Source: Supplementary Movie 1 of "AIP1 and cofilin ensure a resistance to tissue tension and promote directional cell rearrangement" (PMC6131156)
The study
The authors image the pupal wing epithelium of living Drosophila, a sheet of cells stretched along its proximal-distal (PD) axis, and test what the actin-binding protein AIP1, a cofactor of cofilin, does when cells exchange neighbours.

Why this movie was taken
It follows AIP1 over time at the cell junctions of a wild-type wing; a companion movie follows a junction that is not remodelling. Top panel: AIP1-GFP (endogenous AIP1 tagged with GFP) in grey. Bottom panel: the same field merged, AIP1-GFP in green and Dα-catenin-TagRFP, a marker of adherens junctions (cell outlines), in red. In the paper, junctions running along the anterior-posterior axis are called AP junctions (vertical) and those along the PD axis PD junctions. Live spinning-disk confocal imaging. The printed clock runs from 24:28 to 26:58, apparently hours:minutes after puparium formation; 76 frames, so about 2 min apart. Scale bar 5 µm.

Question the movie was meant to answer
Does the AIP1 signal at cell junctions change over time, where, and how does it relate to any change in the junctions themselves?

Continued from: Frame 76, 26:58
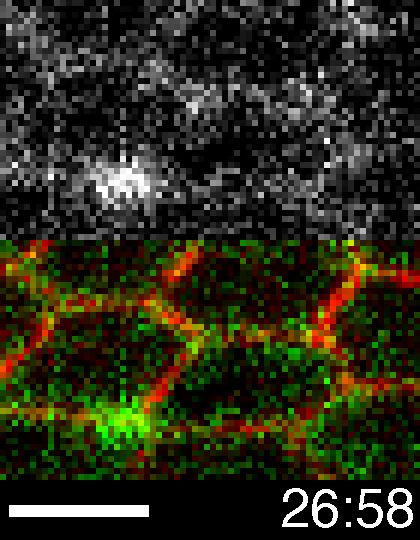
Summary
Adherens junctions hold the pupal wing epithelium together, yet its cells must still exchange neighbours, which requires junctional actin to be rebuilt. AIP1, with cofilin, helps dismantle filaments; its signal reports location, not activity.

Three exchanges appear to complete around the central cell, each replacing a short AP or oblique junction with a PD junction. The first is already nearly collapsed at 24:28 and opens at 24:46. The second collapses between 24:56 and 25:04, just after an AIP1 burst, and opens at 25:06–25:10. In the third, and clearest, the central cell's other AP junction fluctuates for an hour, shortens from 25:28, stalls as an X and opens at 25:54–25:56. Its PD contact reaches about 4.2 µm by 26:58. A fourth site opens briefly (26:42–26:48), then reverts.

AIP1 comes and goes within minutes on shrinking junctions, four-way points and growing PD contacts. Actin is probably dismantled in repeated bouts as adhesion is handed from old contact to new, letting the stretched tissue rearrange while remaining connected.

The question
Largely answered for the third exchange. Relative to the field average, AIP1 on its AP junction is about 2.1-fold until 25:20, 2.6-fold in the minutes before collapse, and about 3.5-fold from 25:34 to 26:02, through collapse, X and early opening; the new PD contact falls back to about 2.1-fold in the last half hour. AIP1 thus moves from old junction to new. The non-remodelling AP junction of the companion movie averages 1.6-fold, exceeds 3-fold in only two of 76 frames and shows no sustained rise. This agrees with reports of AIP1 at reconnecting junctions (PMC11496784).

However, AIP1 also bursts on a contact that does not collapse (25:22), and the first exchange pauses without a strong burst. Noise, two-minute sampling and few junctions leave cause and order unresolved.

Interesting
1. AIP1 keeps pulsing on PD contacts after they open (25:28, 26:02, 26:28), but the three young contacts carry less AIP1 when longer, and pulses barely predict growth in the next two minutes. Actin turnover may therefore remodel or maintain young contacts more than push them apart. The pulses are fairly certain; their role is not. Inactivating cofilin or AIP1 acutely after opening, while imaging F-actin, would test it.

2. The third PD contact lengthens for an hour while its α-catenin mostly stays at about half to four-fifths of that on flanking contacts, without a steady rise. Contacts rich in α-catenin are not poorer in AIP1 here, so the two do not simply exclude each other. New contacts may grow faster than adhesion is delivered, or may bear less tension. Moderate confidence, from one contact. Imaging cadherin delivery, and cutting young and old junctions by laser to compare tension, would separate these.

3. Four-way stalls vary: at least 16 minutes at the first site, 20 at the third, over 35 at the fourth, including a six-minute opening that closes when AIP1 is lowest (26:50), while the second opens within minutes. Continued AIP1 may be needed to hold a fresh contact open. Low confidence; faster imaging with myosin II, in controls and AIP1-depleted wings, would test whether AIP1 loss predicts reversal.

